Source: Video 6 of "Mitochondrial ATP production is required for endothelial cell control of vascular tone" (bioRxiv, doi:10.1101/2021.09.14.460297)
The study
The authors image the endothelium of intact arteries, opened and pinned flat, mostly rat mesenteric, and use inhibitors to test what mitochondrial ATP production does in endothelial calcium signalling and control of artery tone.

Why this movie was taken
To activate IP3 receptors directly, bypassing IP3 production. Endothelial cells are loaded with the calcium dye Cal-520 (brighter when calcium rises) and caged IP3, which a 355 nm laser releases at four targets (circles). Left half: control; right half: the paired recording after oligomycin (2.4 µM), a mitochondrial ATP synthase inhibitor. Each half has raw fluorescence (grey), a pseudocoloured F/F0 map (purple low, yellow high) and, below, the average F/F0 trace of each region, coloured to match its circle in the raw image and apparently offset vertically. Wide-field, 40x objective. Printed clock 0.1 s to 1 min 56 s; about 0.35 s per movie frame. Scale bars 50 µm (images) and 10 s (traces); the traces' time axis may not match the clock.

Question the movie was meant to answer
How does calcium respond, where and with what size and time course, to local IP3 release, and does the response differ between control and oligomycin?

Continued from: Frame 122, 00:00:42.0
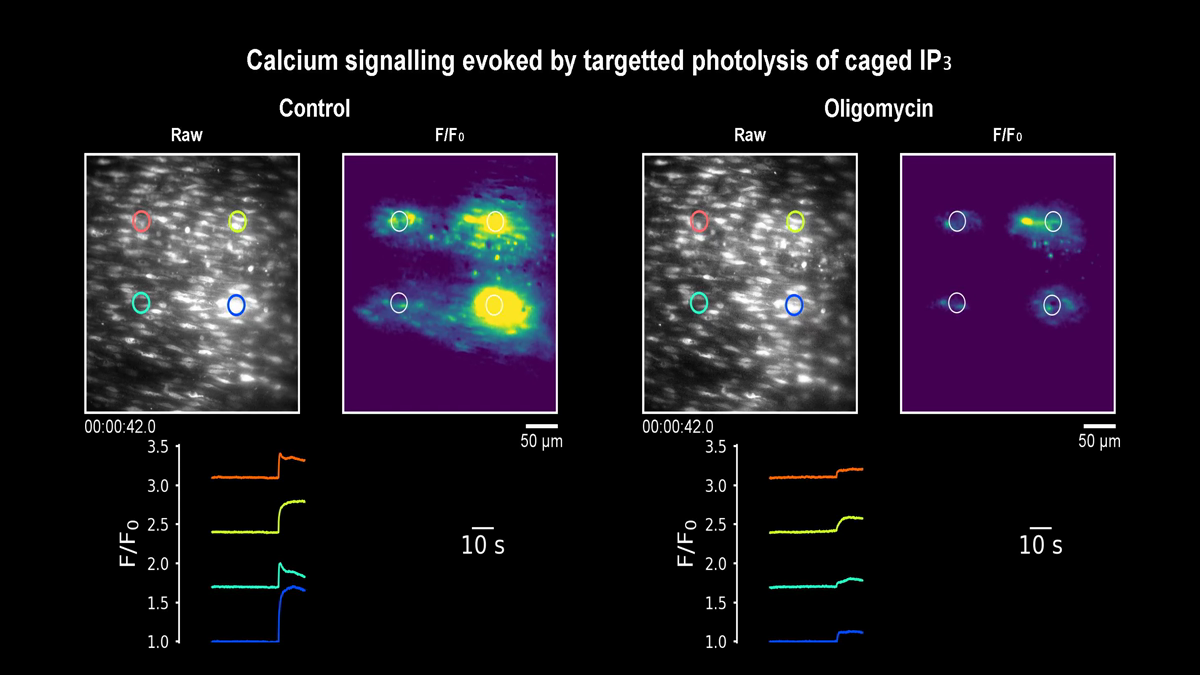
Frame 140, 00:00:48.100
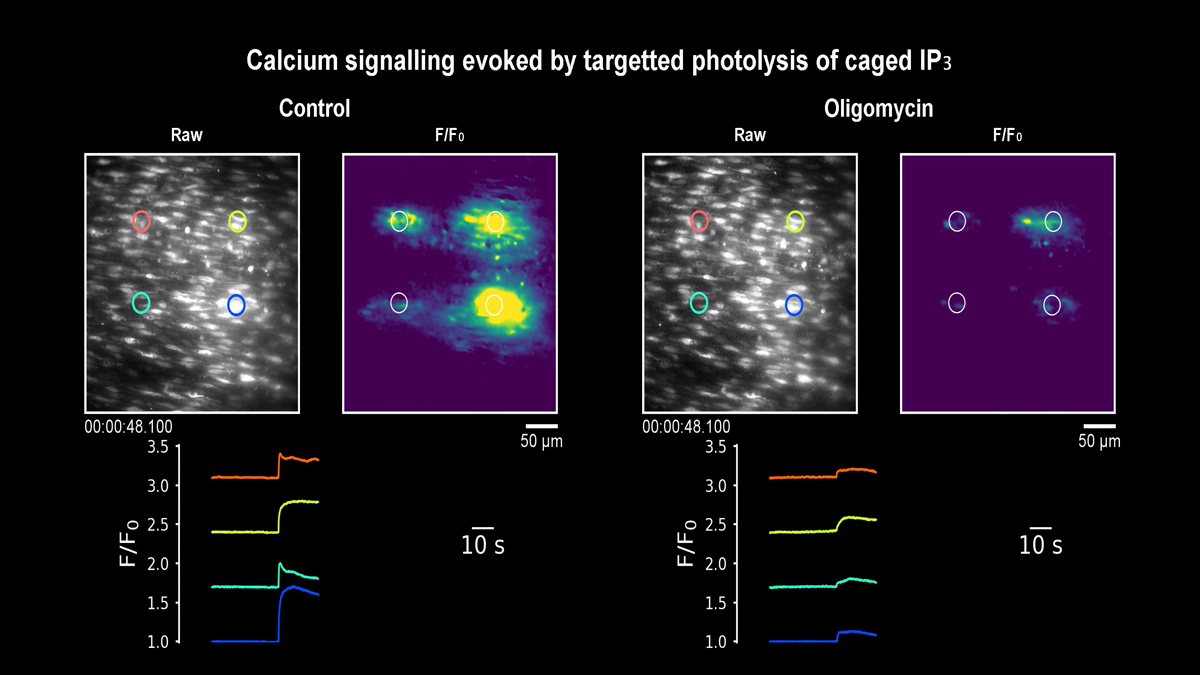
Calcium removal now dominates across most of both endothelial recordings. In control, the cells recruited between targets lose signal first: the link between the upper sites and the lower band both fade. The lower-right average slips to about 0.60 above baseline and the lower-left to 0.11, while the upper-right barely moves. The upper-left site breaks this pattern. Its average bottoms at about 42.5 s, recovers by about 0.03 by 46 s, then levels, as bright spots re-form within the target. Lingering IP3 probably re-triggers release there from a partly refilled store.

With oligomycin, all four sites now decline, to roughly 0.07, 0.16, 0.06 and 0.08, and their patches shrink toward the targets. They lose at least as large a fraction of their signal as control does, so clearance is not visibly slowed and glycolytic ATP probably supports it. That argues against general pump failure, though smaller calcium loads are easier to clear and store filling remains untested.

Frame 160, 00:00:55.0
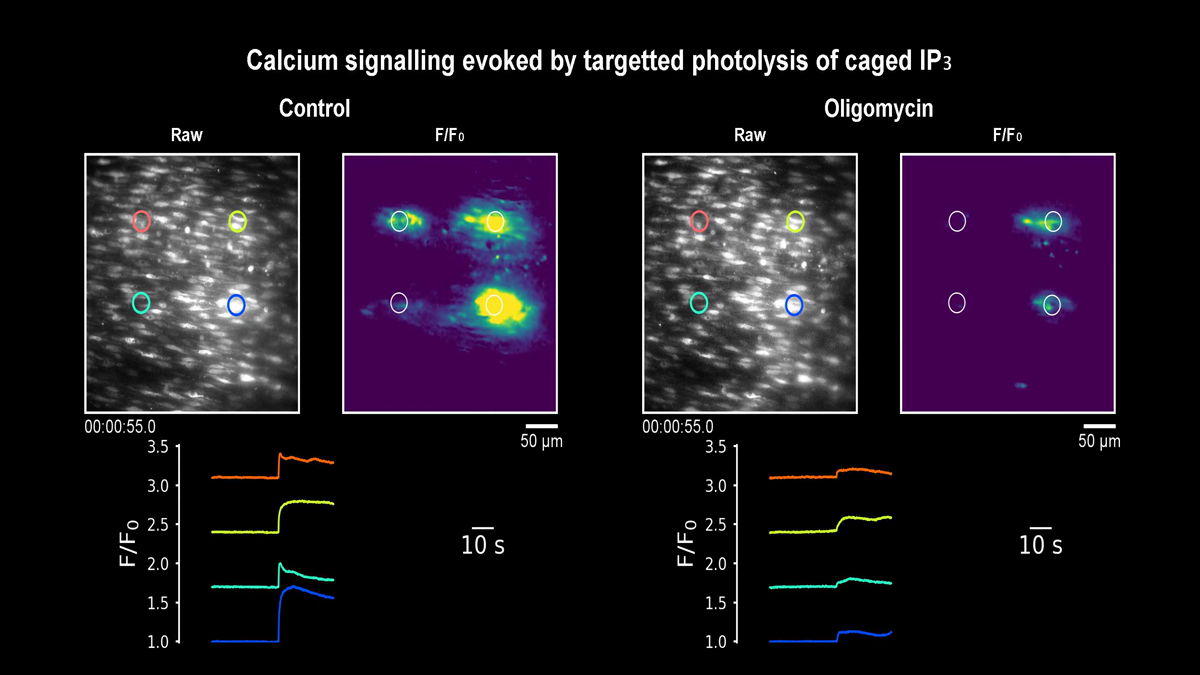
Oligomycin-treated cells at the two right-hand targets release calcium a second time, so the decline at these two was temporary. The upper-right average dips to about 0.16 above baseline, then climbs to 0.19; the lower-right turns upward a few seconds later, from about 0.08 to 0.11. Both nearly regain their first peaks, and streaks along the cell axis brighten there. Lingering IP3 acting on partly refilled stores probably drives this, as proposed for the upper-left control. If so, ER pumping and IP3 receptors still work without ATP synthase, making full store depletion less likely. The left-hand sites keep fading, to about 0.05, which argues against tissue-wide drift.

A small spot far from any target lights up at about 51 s, peaks near 53 s and is already fading, possibly spontaneous release in one cell. That would be unusual, since oligomycin nearly abolishes such basal events in rat arteries (PMC6341391).

Control cells continue slow recovery: the upper-left falls again after its rebound, to about 0.19, the lower-left nears 0.09, and the right-hand sites slip to about 0.36 and 0.55.

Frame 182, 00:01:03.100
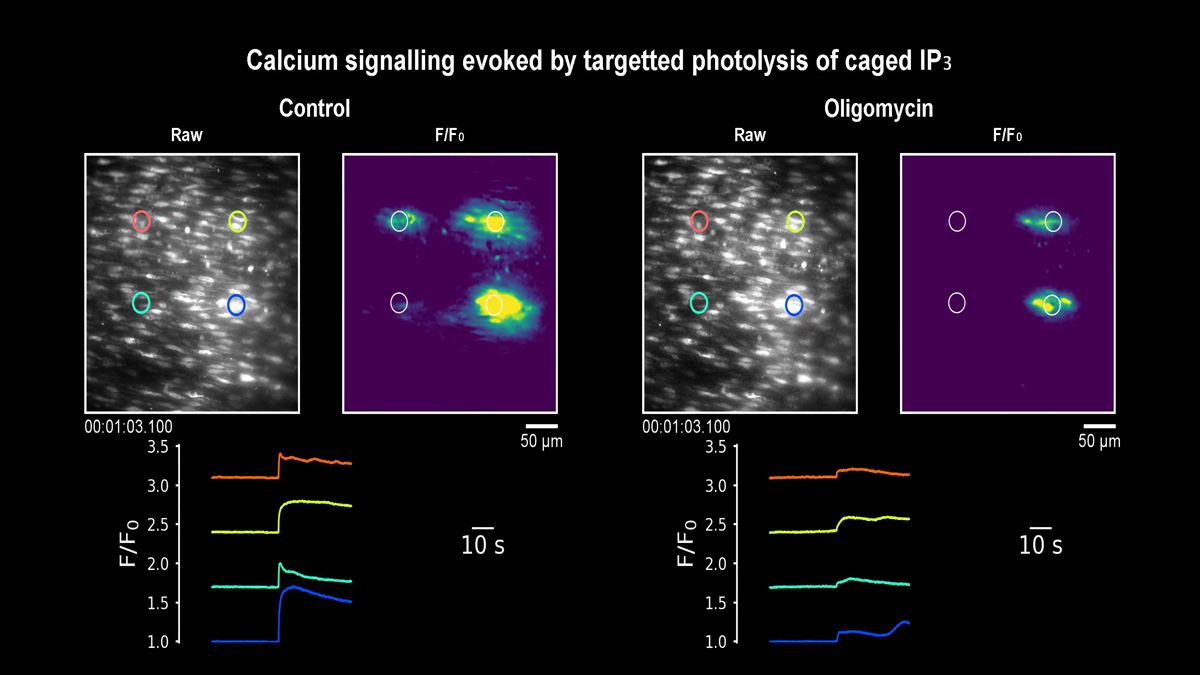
Oligomycin-treated cells at the lower-right target release calcium strongly for a second time, now well beyond their first response. Their average climbs from about 0.12 to 0.25 above baseline over roughly 6 s, double its first peak, then turns slightly down. Signal is brightest in patches beside the target along the cell axis, so nearby cells, or other parts of the targeted ones, are probably joining by regenerative release. These cells therefore still had calcium to mobilise, which further weakens full store depletion and suggests poor initial triggering, although store refilling or calcium entry since the flash could also contribute. The rise is far slower than the control onset and reaches about a third of that site's control peak.

The upper-right oligomycin site levels and slips to about 0.17, the left-hand sites fade further, and the distant spot disappears, so it was a brief event.

Control recovery continues, to about 0.34 and 0.51 at the right-hand sites; the upper-left shows another, smaller rebound, fitting repeated release there.

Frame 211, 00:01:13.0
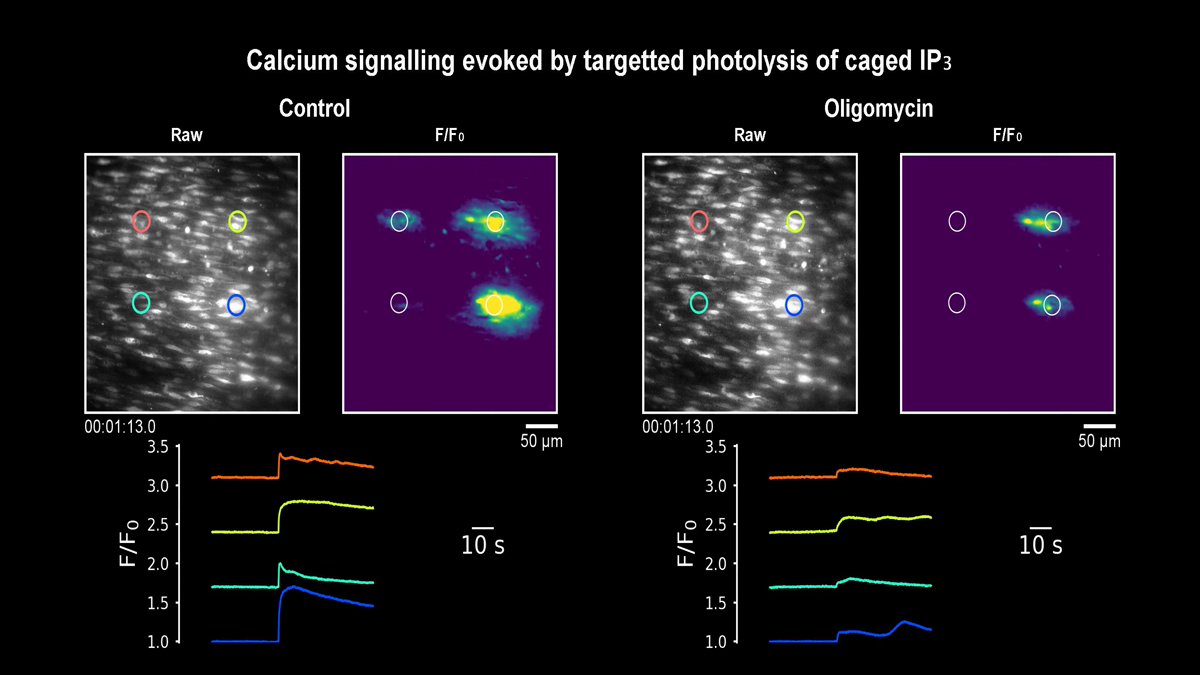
Oligomycin-treated cells at the lower-right target are clearing their large second calcium release, while those at the upper-right release a third time. The lower-right average falls from about 0.25 to 0.16 above baseline, and its patch shrinks to a few spots in and beside the target along the cell axis. Losing over a third of that signal within about 12 s again argues against failed calcium removal with ATP synthase blocked.

The upper-right average dips slightly, climbs to about 0.2 near 1 min 10 s and has barely begun to slip, as a streak along the cell axis re-brightens. Its successive maxima are roughly 16–17 s apart and the two sites peak at different times, which favours local cycles of IP3-driven release and store refilling over tissue movement. The left-hand sites are nearly back to baseline.

Control cells mostly just recover: the link between the lower targets is nearly gone, and the averages reach about 0.13 and 0.06 on the left, 0.31 and 0.45 on the right. The still-saturated right-hand cores suggest IP3 lingers there, so their slower fractional decline need not mean weaker pumping.

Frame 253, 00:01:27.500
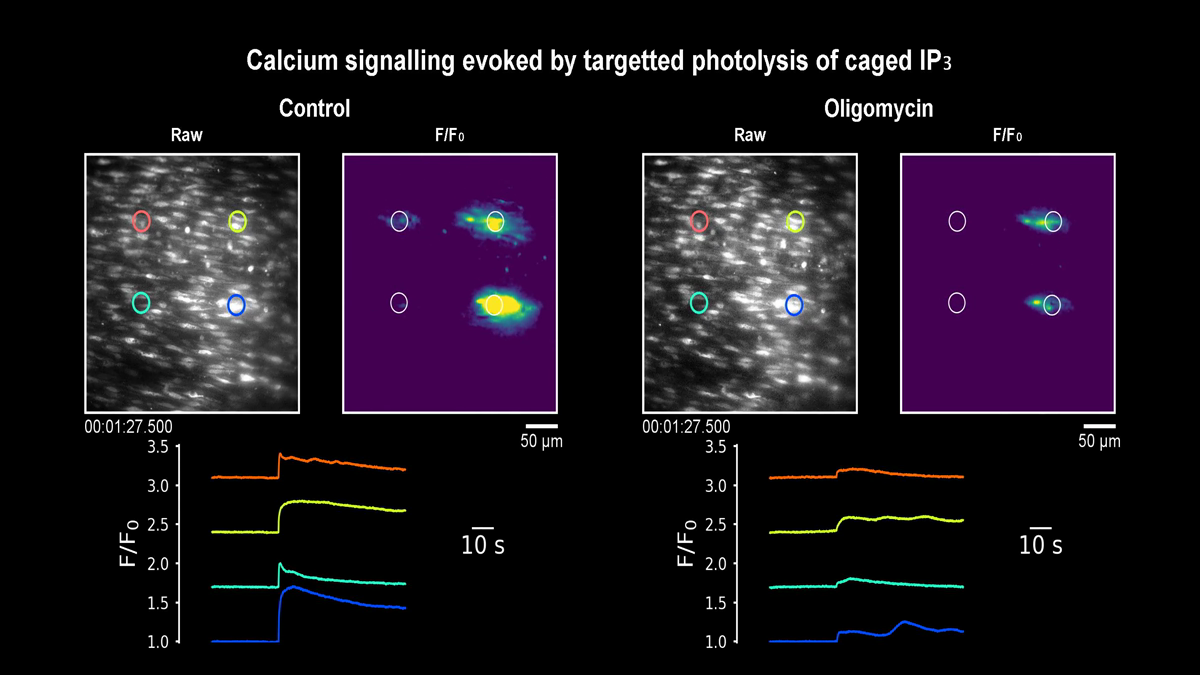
Oligomycin-treated cells at the two right-hand targets keep cycling, out of step with each other. The upper-right average falls from its third maximum, near 0.2 above baseline, to about 0.14 at 1 min 24 s as its streak dims, and has just turned up again. The lower-right average dips to about 0.13, rises to about 0.15 around 1 min 21 s, then slips again. Its third release comes roughly 20 s after the second and is much smaller, as expected if IP3 is running down. The left-hand sites have essentially returned to baseline, so calcium removal goes to completion there without ATP synthase.

Control cells at the right-hand targets instead decline smoothly and ever more slowly, to about 0.28 and 0.43, with cores still saturated; the left-hand sites reach about 0.10 and 0.04. In other cells, strong IP3 stimulation gives sustained calcium and intermediate stimulation gives oscillations. Oligomycin may therefore lower effective IP3 receptor drive, though weaker uncaging would mimic this, and averaging over several control cells could hide oscillations.

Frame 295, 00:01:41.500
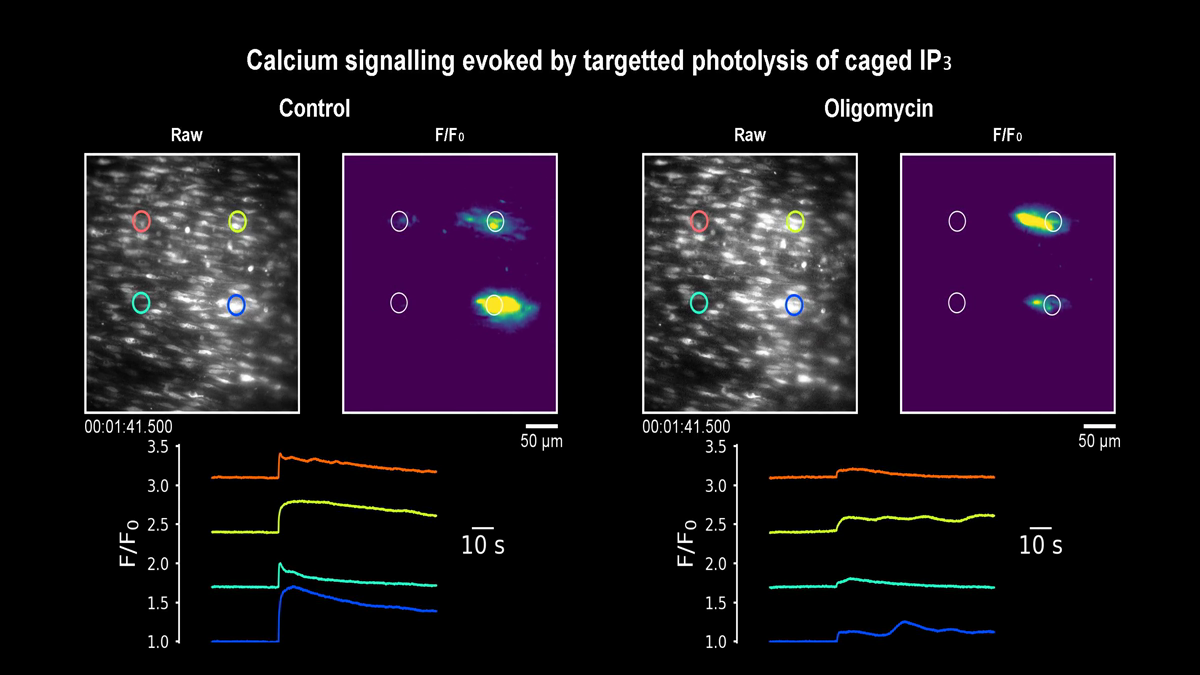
Oligomycin-treated cells at the upper-right target release calcium a fourth time, and this is their strongest release so far. The average climbs from about 0.14 to 0.21 above baseline over roughly 10 s, then levels. It understates the event, because a saturated streak about 60 µm long grows along the cell axis mostly beside the target, probably in neighbouring cells or extensions of targeted ones. It levels about 25 s after the third maximum, against 16–17 s before. A longer refilling period could explain the larger release, so simple run-down of IP3, which I offered for the lower-right site, does not fit here. Over a minute after the flash, phospholipase C may be adding IP3, as it does in neighbours of uncaged cells (PMC12243451). Spontaneous firing is less likely, because oligomycin nearly abolishes it in these arteries (PMC6341391). Either way, they can mobilise substantial calcium without ATP synthase. The lower-right site stays near 0.12, with at most a very small fourth rise.

Control cells at the upper-right site fall to about 0.21, now matching the oligomycin average there, and lose most of their saturated core. The lower-right average reaches about 0.39 with its core still saturated; the left sites approach baseline.

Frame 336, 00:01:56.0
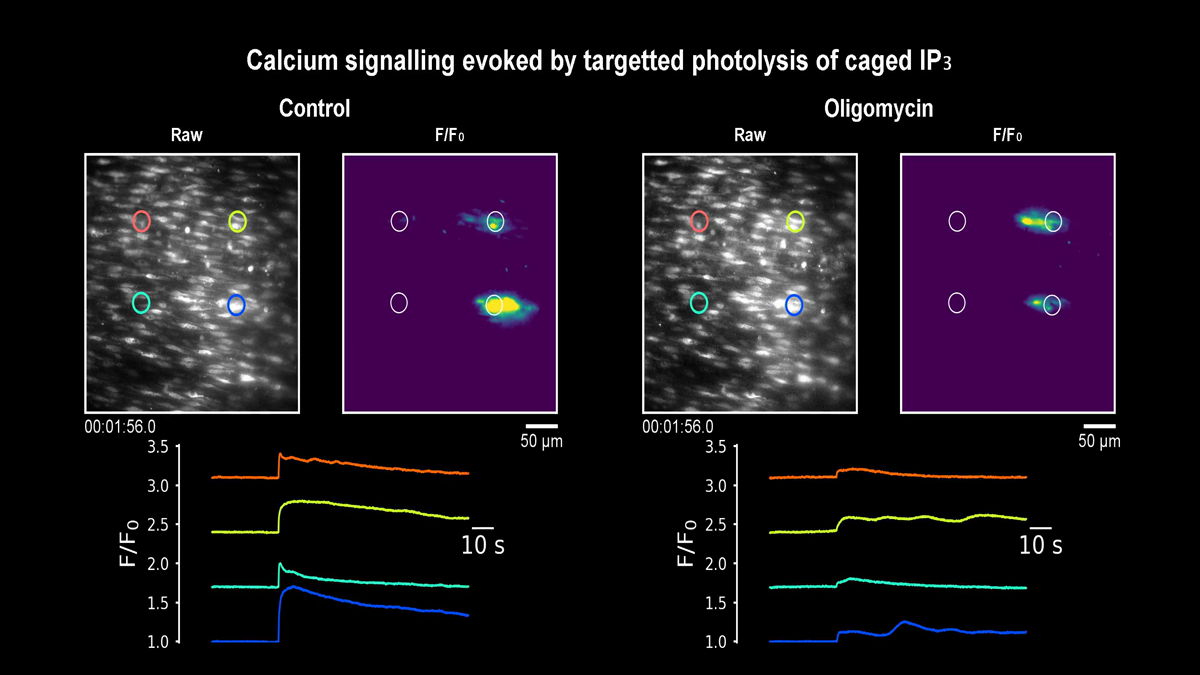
Oligomycin-treated cells at the upper-right target are clearing their fourth calcium release: after a slight further rise, the average falls to about 0.18 above baseline, and the saturated streak shrinks to smaller spots. Calcium removal therefore still follows each release without ATP synthase. The lower-right average stays near 0.12 with no clear new cycle, as if weak release and removal balance; the left-hand sites remain at baseline.

Control cells keep recovering, to about 0.18 and 0.36 at the right-hand sites and about 0.06 and 0.01 on the left. The lower-right core remains saturated, consistent with lingering IP3.

Across the recording, oligomycin cut the first response to between about a sixth and a half of control and curtailed its spread, yet later release exceeded the first at the lower-right site. The first rise is also smaller in displayed raw brightness, so the brighter resting signal alone does not explain it. Blocking ATP synthase thus probably impairs IP3-evoked release itself, beyond any effect on IP3 production. Less sensitive receptors fit best: oligomycin left store content unchanged in rat arteries (PMC6341391), and repeated uncaging normally gives equal responses (PMC9328419), though this artery lacks its own repeat without oligomycin.

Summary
Endothelial cells store calcium in the ER; IP3 opens receptors that release it, and pumps then clear it. Both recordings rested for about 29 s. Uncaging at about 29.3 s triggered control release within one frame at all four targets. Calcium peaked within about 2 s at the left-hand targets (about 0.3 F/F0 above baseline), but over about 8–12 s at the right-hand ones (about 0.4 and 0.7). Signal spread mainly along the cell axis; by 36.6 s intervening cells had joined, and they recovered first. Targeted cells recovered slowly, and the lower-right site remained about 0.36 above baseline at 1 min 56 s.

After oligomycin, the same sites responded at nearly the same time but rose only about 0.1–0.2, with little spread. The left-hand sites returned to baseline. The right-hand sites released calcium repeatedly: the lower-right reached about 0.25 at 1 min 1 s and the upper-right about 0.21 from about 1 min 35 s to 1 min 42 s. Calcium clearance therefore continued without ATP synthase.

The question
Partly answered. The difference between the recordings is clear: local IP3 gave a fast, spreading, long-lasting calcium rise in control, but after oligomycin the first response was about a sixth to a half as large and stayed near the targets. The frames at 30.1 and 36.6 s show this best; those at 1 min 3 s and 1 min 56 s show that later release was not abolished. Because uncaging bypasses IP3 production at the targets, ATP synthase probably supports IP3-evoked release itself; spread may also need new IP3 from neighbours. The movie alone cannot separate less sensitive receptors from partly depleted stores, but oligomycin left store content unchanged in rat arteries (PMC6341391), which favours the receptors. Repeated uncaging normally gives equal responses (PMC9328419), yet weaker second uncaging or run-down is not excluded here: this is one field, with the control apparently first and no time-matched repeat. Resting fluorescence was also brighter after oligomycin at the right-hand sites, which shrinks F/F0 there, although the raw rises were smaller too.

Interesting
1. Right-hand oligomycin sites cycle about every 16–25 s, out of step, while their controls decline smoothly. Reduced receptor drive may turn sustained release into oscillations. The cycling is clear, the cause uncertain. Grading the laser dose without oligomycin would show whether weak IP3 alone causes it.

2. A bright streak beside the upper-right target recurs with each oligomycin cycle, and a hot spot lies in roughly the same place in control at 1 min 3 s. Particular cells may be intrinsically IP3-sensitive. Moderately sure of position, less of cause. Repeated uncaging there, then IP3 receptor and ER staining with cell borders marked, would test this.

3. Control signal crosses between targets over seconds, with separate late onsets in individual cells, so it exceeds blur. In these arteries, such waves are reported to need new IP3 made by phospholipase C in each neighbour, through Gq-coupled receptors, and to survive gap junction block (PMC12243451). That route is probable here but not tested by this movie. Blocking Gq or phospholipase C only outside the targets, with and without oligomycin, would show whether oligomycin also stops recruitment. Carbenoxolone should be avoided, as it inhibits IP3-evoked release itself (PMC9328419).

